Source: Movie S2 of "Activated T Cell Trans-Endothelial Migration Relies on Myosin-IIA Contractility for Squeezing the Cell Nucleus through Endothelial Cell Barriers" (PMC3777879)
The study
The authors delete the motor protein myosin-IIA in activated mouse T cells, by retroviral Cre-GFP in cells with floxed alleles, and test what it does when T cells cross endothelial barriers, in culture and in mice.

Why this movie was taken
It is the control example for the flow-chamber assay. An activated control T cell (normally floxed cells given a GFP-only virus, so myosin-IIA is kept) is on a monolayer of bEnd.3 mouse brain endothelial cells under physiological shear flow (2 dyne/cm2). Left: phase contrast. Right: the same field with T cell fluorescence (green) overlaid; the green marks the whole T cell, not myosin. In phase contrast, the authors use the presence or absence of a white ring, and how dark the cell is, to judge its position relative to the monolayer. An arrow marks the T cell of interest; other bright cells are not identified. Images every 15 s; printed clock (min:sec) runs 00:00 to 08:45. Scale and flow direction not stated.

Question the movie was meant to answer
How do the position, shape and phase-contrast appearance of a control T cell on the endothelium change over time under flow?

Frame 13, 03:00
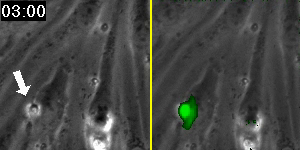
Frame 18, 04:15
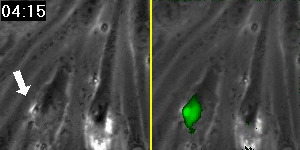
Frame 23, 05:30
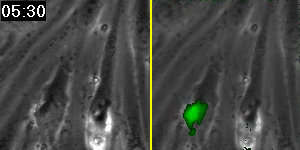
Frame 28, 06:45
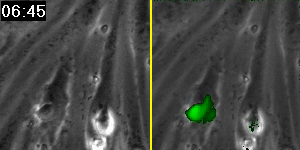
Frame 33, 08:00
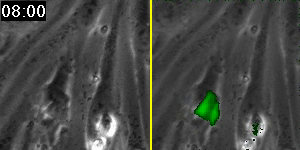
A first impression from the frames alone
A neighbour grows a dark ringless lobe, then reverses and regains a thick ring. Seen: its ring opens from 02:00, a very dark lobe grows and the bright part is reduced to one side by about 03:00 to 05:30. From 05:45 a thick ring re-forms, nearly closed by 06:45, while the dark lobe shrinks, and the cell stays raised to the end. By the authors' ring criterion it would have been scored as partly crossed and then uncrossed. Inference: an aborted crossing, reverse passage, or reversible spreading on top. If spreading alone can open the ring and give a black lobe, the criterion can misclassify incomplete events. If it is a real reversal, failed crossing is a measurable outcome. The cell could be one whose dye is not shown, which is a guess.

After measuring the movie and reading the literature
A neighbouring cell seems to abandon its crossing
Beside the T cell that crosses the vessel-lining layer in this movie, one unidentified cell loses most of its bright outline and turns dark on one side for about three minutes, then rounds up again, as if it began a crossing and gave up, although the movie cannot show depth.

The two tests that would settle this finding, depth and the neighbour's red channel, are not in the released movie and could not be run. What follows is one cell seen in phase contrast.

Beside the marked, crossing T cell is a bright, unmarked neighbour. Its white outline is nearly complete until about 01:15, opens from 02:00, and covers only 31-42% of its rim from 02:45 to 05:15, while a very dark lobe grows to about 60 pixels. From 05:45 the outline closes again to 88% by 06:45, and the lobe shrinks to a stub. Background, a fixed strip of endothelium and the bright object below do not follow this course, though one small bead does gain contrast. The outline is never wholly lost: a bright crescent stays. The cell is therefore at most partly crossed.

The likeliest biology, a little better than even, is an uncompleted crossing: part of the cell slid under the layer and was withdrawn. Spreading on top is a strong rival, and my checks strengthened it. In labelled cells, ring loss with regain is visible in 3 of 20 knockout tracks (one in S1, two in S4) and ambiguously in 1 of 24 control tracks. In those three knockout cells the interior was slightly brighter than background at the minimum, so they elongated and re-rounded without visible darkening. The labelled cells thus repeat the ring change but not the dark lobe. S3's knockout cell keeps its ring throughout.

A dependence on myosin-IIA is not shown. Automatic counts change direction with threshold, and the neighbour's genotype is unknown; its green pixels are near threshold.

The authors print this same cell in all four rows of their Figure 2C control series without remark. They score ring loss with darkening, describe a permanent ring in failing knockout cells, and say retraction was not examined. Figures 3, 4 and 5 show no reversal. The S1 knockout cell that regained its ring carries a 'not completed' arrow, so there is no evidence that it was misscored.

The kind of event is known. UFMTrack defines and counts 'uncompleted transmigration' of T cells on brain endothelium under flow, separately from rare reverse transmigration. What is left as new is small: an overlooked example in a printed control series, and a few knockout cells whose ring was not permanent. Confocal depth and scoring of the raw two-colour recordings would be needed for more.

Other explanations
1. Reversible spreading or elongation on top, no crossing: about 33% (raised). For: 3 labelled KO cells lose and regain the ring while elongating, without a dark interior. Against: in this cell the lobe is very dark beside a raised bright body. Needs z data.
2. Dying or detached endothelial cell, or debris: about 9%. For: irregular shape at 00:00, debris-like bright object below, dim green. Against: round T-cell-sized ring in frames 4-8 and smooth remodelling.
3. Full crossing and true return: about 2%. Against: crescent never lost.
4. Focus, drift or display: about 1%. Against: stable fixed strip and neighbour. One bead changes contrast. In S1 there is a focus dip at frames 5-8, before that cell's minimum at frames 29-32.

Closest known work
Nearest: PMC11999694 (UFMTrack, eLife 2025; passages opened). T cells on mouse brain endothelium under flow in phase contrast: 'uncompleted transmigration' is a partly crossed (phase-dark) cell that retracts its protrusion and continues on top; it is quantified, and rare 'reverse transmigration' is separated. Same event class, sign and similar shear. Differs: primary endothelium, no myosin-IIA deletion.
PMC3634075 (passages opened): neutrophils with myosin II inhibited; bright above, dark below, repeated attempts, stuck tail. Differs: most of the cell stays under; no return to the top in the passages read.
PMC8121105 (passages opened): T-cell probing protrusions into brain endothelium; no ring regain in the passages read.
PMC6460670: search listing only.
Left as new: only that this unremarked event is in the printed control series, and that ring regain also occurs in a few labelled KO cells. Not a new kind of event.

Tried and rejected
- Genotype effect: not supported. Strict criterion (ring minimum under 25% of both sides): S1 KO 0, 1, 2 of 9 and control 1, 1, 0 of 12 at thresholds 120, 150, 180; S4 KO 1, 0, 1 of 11 and control 0 of 12 at thresholds 100, 130, 160. Loose criterion at the middle thresholds: KO 6 of 20, control 3 of 24; at S1 threshold 120 it reverses (KO 1 of 9, control 6 of 12). No significance test was run. Control cells also leave the ring-bearing state by crossing, which biases the comparison.
- The automatic S4 list is not clean: tracks 9, 20 and 27 are not convincing losses and regains by eye; 21 and 73 are. Only five S4 candidates were viewed, and track 21 lies at the image edge.
- S1: tracks 6 and 22 keep a bright body; green track 5 is ambiguous.
- Template matching to find the S2 field in S1 or S4: no match, best about 0.46; no positive control run and only 90-degree rotations.
- Dim green as proof of genotype: rejected, near threshold, with stray pixels also on other objects.
- Best-centre ring metric: failed.
- Five further searches gave nothing closer than UFMTrack, which a check found.

